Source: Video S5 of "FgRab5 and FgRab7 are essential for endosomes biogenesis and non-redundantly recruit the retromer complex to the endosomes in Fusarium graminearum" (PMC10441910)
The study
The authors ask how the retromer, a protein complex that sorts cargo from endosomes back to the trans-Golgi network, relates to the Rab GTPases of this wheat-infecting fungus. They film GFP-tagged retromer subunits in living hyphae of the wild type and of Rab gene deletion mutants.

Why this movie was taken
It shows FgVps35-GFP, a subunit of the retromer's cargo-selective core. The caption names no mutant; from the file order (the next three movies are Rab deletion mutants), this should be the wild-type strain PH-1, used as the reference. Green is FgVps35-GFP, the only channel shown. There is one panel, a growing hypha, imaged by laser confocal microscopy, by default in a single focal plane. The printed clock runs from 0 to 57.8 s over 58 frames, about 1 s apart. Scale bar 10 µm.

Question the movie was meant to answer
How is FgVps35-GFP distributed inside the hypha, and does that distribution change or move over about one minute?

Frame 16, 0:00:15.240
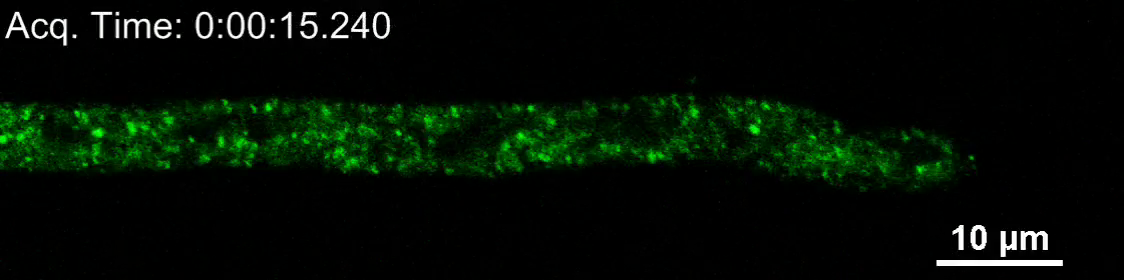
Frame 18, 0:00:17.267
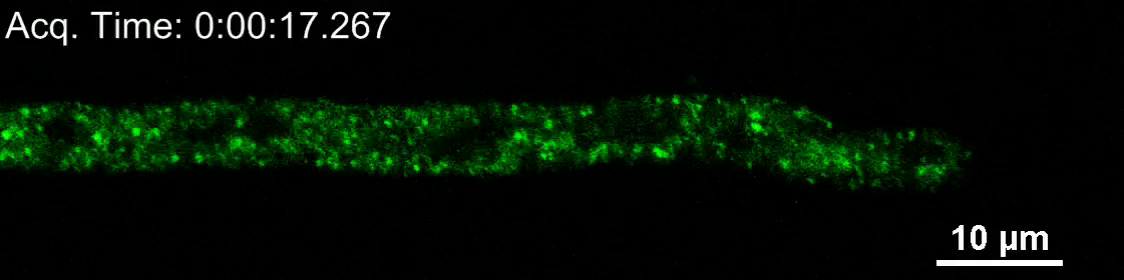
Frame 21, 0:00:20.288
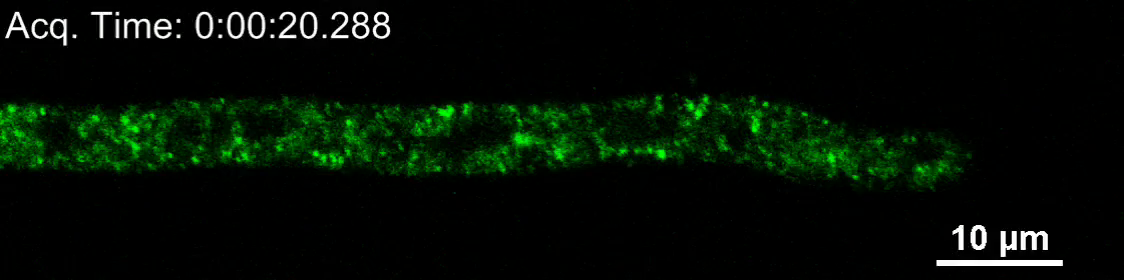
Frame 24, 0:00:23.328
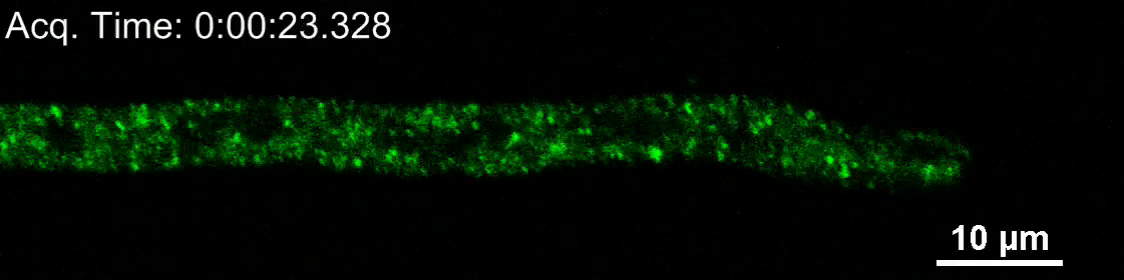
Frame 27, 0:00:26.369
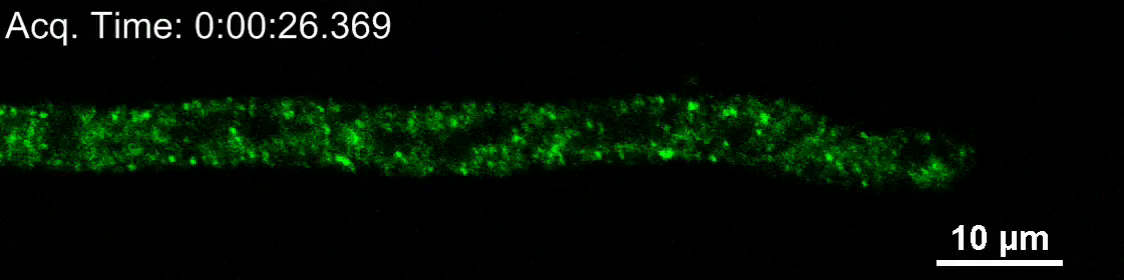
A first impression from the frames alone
Long-lived retromer gatherings may favour the tipward side of excluding compartments. Seen: the sites that stay occupied longest mostly lie on the side of a compartment facing the apex. They are the midway body (about 13 to 43 s, tipward border), the bright group at the tipward upper shoulder of the far-back compartment (about 29 to 54 s), the often repopulated column of bodies at the tipward end of the elongated compartment behind the taper (about 34 to 41 s), and the near-tip gathering, which ends on its compartment's tipward face. A row on a rear face far back at 48 to 51 s was shorter lived and kept changing shape. The notes call borders repeatedly occupied but do not describe a tip-directed polarity. Inference: endosomes could collect at a polar microtubule-organising site if the compartments are nuclei, at a polarised vacuole contact zone, or where tipward-running endosomes re-form a queue after squeezing past an obstacle. Four sites picked by eye could be coincidence.

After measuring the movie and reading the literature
Tipward bias of retromer bodies not established
In one fungal hypha, long-lasting retromer signal was greater on the tip-facing edge of six of seven dark compartments, but chance placement gives that often enough, the seventh is strongly the opposite, and a second wild-type hypha shows no clear lean.

The tests this claim most needs cannot be run: no second wild-type FgVps35-GFP hypha exists in the paper, and no marker says whether the dark compartments are nuclei or vacuoles. Those that could be run do not establish the claim.

What is seen is this. Retromer marks many small bodies around dark compartments in one growing hypha. The sites the reader named exist; the midway body is the longest track in the movie, 38 frames. With all seven persistent compartments outlined in each frame, six have more long-lasting signal on the tipward face. So the reader saw something measurable.

It is weak as a polarity. The compartment at x~265 is strongly reversed (.009 tipward, .127 rearward), because a signal lasting the whole movie sits between it and the compartment behind: tipward of one, rearward of the other. Other sites lasting over 40 frames lie on flanks or in open cytoplasm and were not listed by the reader. Rear faces carry more bodies in four of seven compartments. Relocating the long-lived patches at random gives six or more of seven in 6 to 12% of trials, depending on run length, and without the near-tip compartment the mean difference arises in about 30%. Shuffling the frames leaves the asymmetry largely intact, so it mostly reflects where signal is brighter on average, not how long bodies are held.

Some measurements go the other way. Pooled tracked lifetimes are slightly longer on tipward faces (2.02 against 1.69 frames), though per compartment the direction depends on detection threshold. If the touching pair is set aside, a choice made after seeing the data, the other five are all tipward, p 0.03 to 0.04; dropping the near-tip one too gives p 0.05 to 0.11. The test has low power: one tip-face body planted at each compartment for 30 frames is detected in 25 to 40% of trials. The other wild-type hypha, labelled with FgVps17-GFP, leans slightly the same way, 7-9 of 12-13 compartments, but within chance (p 0.11 and 0.37). Mutant hyphae show no tipward majority.

I commit to chance, selection by eye and uneven cytoplasm, about 70%. The few static bodies may be docked on vacuole or late-endosome membranes with no preferred side: Fig. 4A shows puncta on single sectors of Rab7 rings, and rice blast retromer lies at vacuole surfaces. That, and the spindle-pole, polar-contact and queueing ideas, are untested here. The paper's text, six figures and supplement mention no such bias. "Not real" here means not shown to be real: a moderate bias in this hypha is not excluded.

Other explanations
1. Single endosomes held at vacuole or late-endosome contacts, no preferred side. For: puncta on one sector of FgRab7 rings in Fig. 4A; M. oryzae MoVps35 at vacuole membranes. Against: rims not enriched overall here. No vacuole marker in the movie. About 0.4 as the reason for the few static bodies; compatible with the best explanation.
2. True tipward polarity (spindle-pole body, polar vacuole contact, queue). For: 6 of 7; 5 of 5 without B/C. Against: C, spot number, S1 not beyond chance. Mechanism untestable without markers. About 0.12.
3. Uneven cytoplasm and normalisation. For: asymmetry survives frame shuffling; cap in front of T is 1.68 times local reference against 1.02 behind, and I suspect the per-column reference inflates values at the narrow apex (inference). Against: the D body is a discrete 38-frame track. About 0.4 as contributor, overlapping the best explanation.
4. Drift, bleaching, saturation, repeated frames: not the cause.

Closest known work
Nearest: PMC7814966 (opened by passages): MoVps35 in M. oryzae is fast-moving puncta, most aligned at the surface of MoYpt7 vacuoles and endosomes. Same: retromer at compartment borders. Differs: no tip-facing side or dwell time in the passages read. PMC4686016 (opened by passages): MoVps35-GFP puncta at or near vacuolar membranes, with time-lapse; same difference. PMC10441910 (source, opened): puncta on Rab7 rings. PMC4148197 (search opening only): bidirectional early endosome motility in hyphae. PMC2884189 (search opening only): Vps32-GFP aggregates often associated with vacuoles. What would be left as new is only the tipward side preference, which is not established here.

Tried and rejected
Nine outline/sector settings: 5-6 of 7 each. Automatic linking: 6/7 and 7/9. First and second halves: C rearward in both; F flips to slightly rearward in the second. A planted 15-frame rear body raised rear dwell at all 7 compartments, so the measure sees a body. Power of the group test: planting one tip-face body at each compartment is detected at p<0.05 in 25/5% (15 frames), 40/25% (30 frames), 55/38% (all 58 frames) of trials, by count/difference. First relocation run crashed and was redone. S7 and S8 were first run at the wrong scale (7.3 and 12.6 px/um; bars give 7.1 and 8.3) and redone. Could not be run: marker test for nuclei or vacuoles, second FgVps35 wild-type hypha.

